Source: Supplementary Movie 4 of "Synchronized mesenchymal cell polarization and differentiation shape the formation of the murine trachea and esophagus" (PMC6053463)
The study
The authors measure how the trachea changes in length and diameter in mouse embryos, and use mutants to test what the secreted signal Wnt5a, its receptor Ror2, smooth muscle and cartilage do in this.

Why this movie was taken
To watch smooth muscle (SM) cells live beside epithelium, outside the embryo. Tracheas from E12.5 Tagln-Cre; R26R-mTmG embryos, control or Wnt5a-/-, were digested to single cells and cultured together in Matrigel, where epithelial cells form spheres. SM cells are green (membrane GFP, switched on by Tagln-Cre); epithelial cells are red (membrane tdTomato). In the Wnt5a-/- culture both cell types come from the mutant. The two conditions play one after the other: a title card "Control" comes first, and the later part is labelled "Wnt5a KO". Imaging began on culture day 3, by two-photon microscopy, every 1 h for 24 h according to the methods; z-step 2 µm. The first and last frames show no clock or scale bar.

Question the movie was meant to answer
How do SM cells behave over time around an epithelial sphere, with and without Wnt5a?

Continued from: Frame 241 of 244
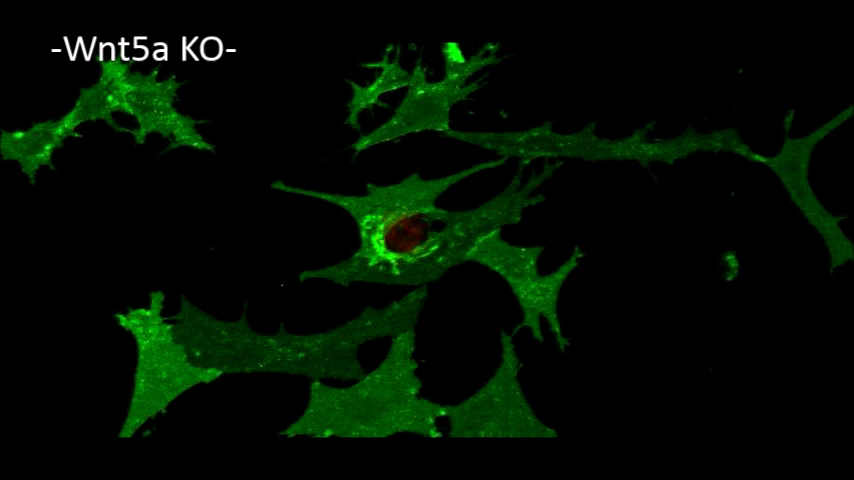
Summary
Mouse tracheal smooth muscle (SM) cells migrate to a rebuilt epithelial sphere by extending protrusions, contracting and releasing adhesions. Each condition contains only about 12 distinct images, roughly 2 h apart if they span the stated 24 h. The mutant images are held for fewer frames, so speeds should be compared per image, not per frame.

In the control, a joined group first probes near the sphere (frame 61), then forms an arc (73). From 61 to 109 its inner margin advances steadily, closing the gap from about 1.7 to 1 sphere diameter, while the rear pulls in and the arms extend around the sphere. By 128 the bend has stalled but the arms have narrowed the opening; the wrap is incomplete. Overlaps between cells form and dissolve throughout. Faint tdTomato cells, probably mesenchyme, lie in the gap and touch the upper arm (61–97).

Without Wnt5a, SM cells begin sparser and farther away, with no such mesenchyme beside the sphere (193). They still migrate, point arms at the sphere (210) and border most of it by 223. That cover persists to 241, although the cells providing it change (236) and their long arms run past the sphere.

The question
The movie answers this partly. Control SM cells advance as a cohesive band that progressively curves around the epithelium (61–128), without enclosing it. Wnt5a-/- SM cells arrive more individually, from several directions, with end-on arms, changing partners and less consistent alignment (210–236), yet make closer apparent contact from 223 onward. Wnt5a is therefore not strictly needed for motility, approach, contact or local covering here; a role in coordinated direction is plausible but unproven. Each condition shows one sphere, with different starting density, distance and neighbours, and projection may exaggerate contact. No polarity marker is shown, and both mutant cell types lack Wnt5a, so its source and target remain unresolved.

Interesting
1. Control SM cells curve around the sphere across a gap, whereas mutant cells appear to lie on it (128 versus 223–241). Faint tdTomato cells occupy part of the control gap, and the upper arm forks on one of their processes (73–97), so mesenchyme may space or steer the SM cells; Wnt5a could also affect spacing. Confidence is moderate for the cells being there, low for their role. A mesenchymal marker, laminin staining and spheres matched for SM density, with and without added mesenchyme, would test this.

2. SM cells repeatedly form fingered overlaps, up to about twice as bright as single membrane, and then lose them (73–128; also mutant 210 and 241). They may crawl over one another to rearrange without separating. I am fairly confident of overlap, less so of its function. In endothelium, Wnt5a–ROR2 strengthens cell junctions during collective migration (PMC6684320), so comparing overlap lifetime in control and mutant, with two-colour SM labelling and cadherin imaging, would be informative.

3. The mutant sphere's tdTomato falls by about 85% from 193 to 241, more than half of it before much SM overlap, so SM cover is not the main cause. Early saturation means the true fall could be larger. Bleaching or declining epithelial health could explain it. The changing visible outline at 236–241 follows the edge of the SM cover and does not show squeezing. Confidence is high for the fading, low for its cause. An unexposed field, a cell-death reporter and a second epithelial label would separate these.

